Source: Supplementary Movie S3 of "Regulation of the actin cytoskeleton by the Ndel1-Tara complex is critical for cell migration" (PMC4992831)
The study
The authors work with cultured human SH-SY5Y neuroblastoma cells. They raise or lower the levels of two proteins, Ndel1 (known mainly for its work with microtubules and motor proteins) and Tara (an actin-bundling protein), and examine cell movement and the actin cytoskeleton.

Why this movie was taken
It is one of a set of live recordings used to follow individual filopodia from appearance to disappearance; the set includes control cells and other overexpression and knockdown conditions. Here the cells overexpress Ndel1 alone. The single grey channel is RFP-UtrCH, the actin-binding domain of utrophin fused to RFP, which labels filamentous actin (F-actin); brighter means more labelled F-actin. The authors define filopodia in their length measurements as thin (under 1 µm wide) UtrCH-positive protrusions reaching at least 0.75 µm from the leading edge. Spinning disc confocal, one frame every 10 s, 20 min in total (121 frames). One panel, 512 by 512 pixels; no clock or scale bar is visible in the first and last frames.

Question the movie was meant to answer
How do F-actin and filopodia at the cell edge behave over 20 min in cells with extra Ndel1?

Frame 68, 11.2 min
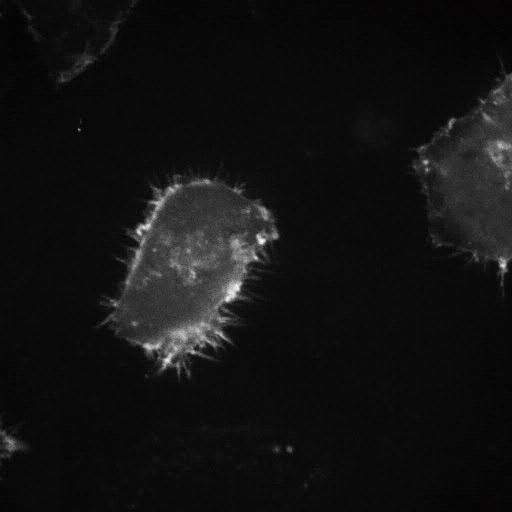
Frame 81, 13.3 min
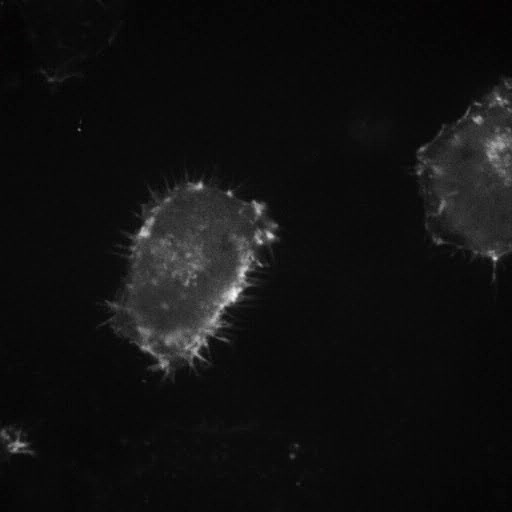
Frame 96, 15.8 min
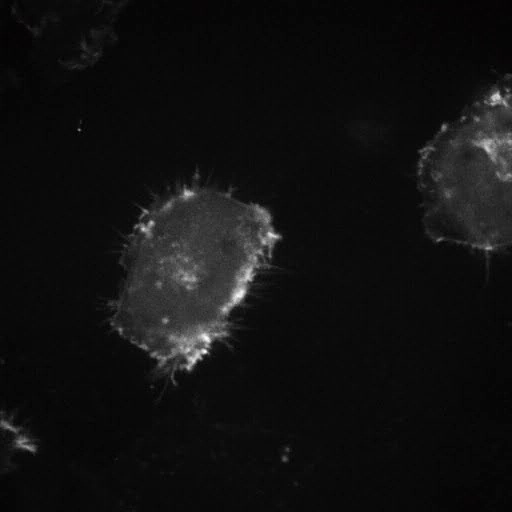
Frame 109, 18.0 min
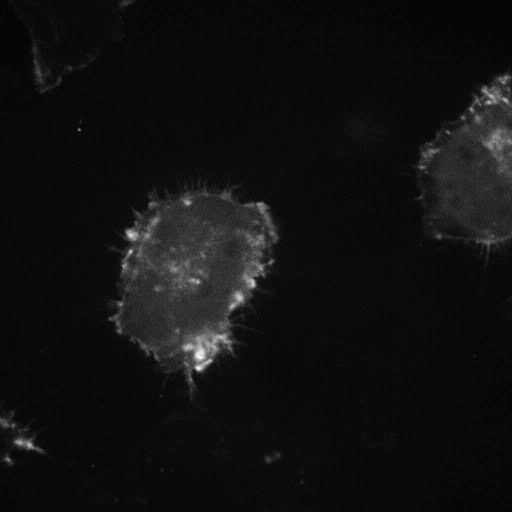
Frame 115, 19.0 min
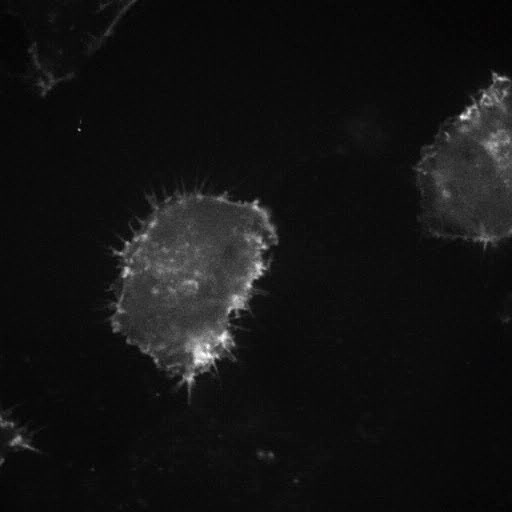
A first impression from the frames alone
Rear spikes lengthen because the margin retreats beneath nearly fixed tips, so a length-based filopodia definition would count probable retraction fibres. The frames show thin, F-actin-positive spikes whose tips barely move while the margin withdraws. They therefore become longer without visible tip advance. They would pass the width and length definition of filopodia, although they are probably anchored remnants. Any condition that changes cell crawling could then change apparent filopodia length or lifetime without changing tip assembly. It is inference that these are retraction fibres rather than anchored filopodia.

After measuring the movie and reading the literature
Retreating cell edges lengthen spikes, but only partly
At the withdrawing end of this one cell the thin actin spikes come and go and their tips move, while edge retreat supplies about a third to a half of their lengthening, so they are not simply remnants left behind by the edge.

A spike on a cell edge can lengthen because its tip grows out or because the edge pulls back behind it. The first reader proposed that at the rounded top of this Ndel1-overexpressing cell only the second happens. The tests that would name these spikes, an adhesion marker, fascin or myosin X, cannot be run here, so what follows concerns movement only, in one cell.

The edge does pull back; a speck on the substrate does not move. But tips are not nearly fixed. Spikes shoot out, stand briefly and collapse. None of 87 top tracks spans frames 68-115, although broken links shorten tracks.

I split each growth bout into tip advance and base retreat. In the named region 23 bouts gained 8.3 px on average, 4.5 from the tip and 3.8 from the base: a base share of 0.45 (0.30-0.62), with base retreat dominant in 8 of 23 and a still tip in 3 of 23. Nine settings gave 0.32-0.50, with still tips in up to 7 of 20. Synthetic spikes with fixed tips returned 0.98, so the method can find the proposed behaviour.

Some evidence favours the first reader. Individual spikes in this row lengthened while the tip moved inward and the base moved further. Over all retreating margins of this cell the share is 0.64, with 37 of 61 bouts base-dominated and 20 of 61 with still tips. Advancing margins are near zero, but margins were classed by edge motion, so the sign of that contrast is partly built in.

Base retreat is also sizeable at retreating margins in all five other movies opened, including the control, so it is not specific to Ndel1. The clearest trailing spikes are in the Tara plus Ndel1 cell, share 1.09, though its tips tend to drift inward.

Whether this biases length is unsettled: retreating margins have longer spikes in two of six movies, about equal ones in three and shorter in one. The paper's length figure uses immunostained cells and Ndel1 alone is not significant there. Its lifetime montages show edges shifting beside followed spikes in at least two of five enlarged rows, without comment.

The idea is established. Filopodyan separates tip from base movement and reports non-protrusive formation; another paper treats retraction fibres and filopodia as interconvertible. What remains is a narrow, untested question about the Tara plus Ndel1 condition.

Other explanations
1. First reader's model (nearly fixed tips, probable retraction fibres) as the main account of the named row: about 15%. For: base-dominated in 8 of 23 bouts, individual tracks in a check, 37 of 61 across all retreating margins. Against: still tips in only 3 of 23 (up to 7 of 20 at the loosest ridge setting), tip turnover. It fits the right edge of S4 better.
2. Pure tip-driven filopodia, edge retreat negligible: about 5%. Against: base share 0.30-0.62 excludes zero; the retreating/advancing contrast is weaker evidence because it is partly built in.
3. Tracking, tilt, fading or segmentation explains the split: about 5%. Against: synthetic cases and nine settings. For: links are capped at 7 px per step, short tracks are excluded, faint tips are missed.
4. Stage drift: excluded by the speck.

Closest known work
Nearest: PMC5626553 (Filopodyan; passages opened). Same: tip and base movement measured separately; 17 of 45 growth-cone filopodia began without tip protrusion; filopodia and retraction fibres described as interconvertible. Differs: growth cones, not sorted by edge direction, no Ndel1/Tara. Left as new: only numbers for these particular cells.
PMC2910478 (passages opened): retraction fibres can be left behind as the lamellipodium retracts and are interconvertible with filopodia. Differs: no length budget.
PMC4167701 (passages opened): filopodia adhesions and edge retraction cycles; no tip/base budget in the passages seen. PMC2229861 (opened): no match. Others as abstracts only.

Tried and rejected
Ridge-component segmentation missed or merged spikes; replaced by contour-seeded tracing. Column kymographs confuse tilted, sideways spikes with growth. Peak-length inflation at retreating versus advancing margins is inconsistent over six movies: longer in S4 (26.2 vs 21.5) and slightly in S1 (15.5 vs 13.5), equal in S3 and S7, similar in S6 (13.5 vs 14.1), shorter in S2 (13.1 vs 17.7). Pixel size was not found, so all values are in pixels.

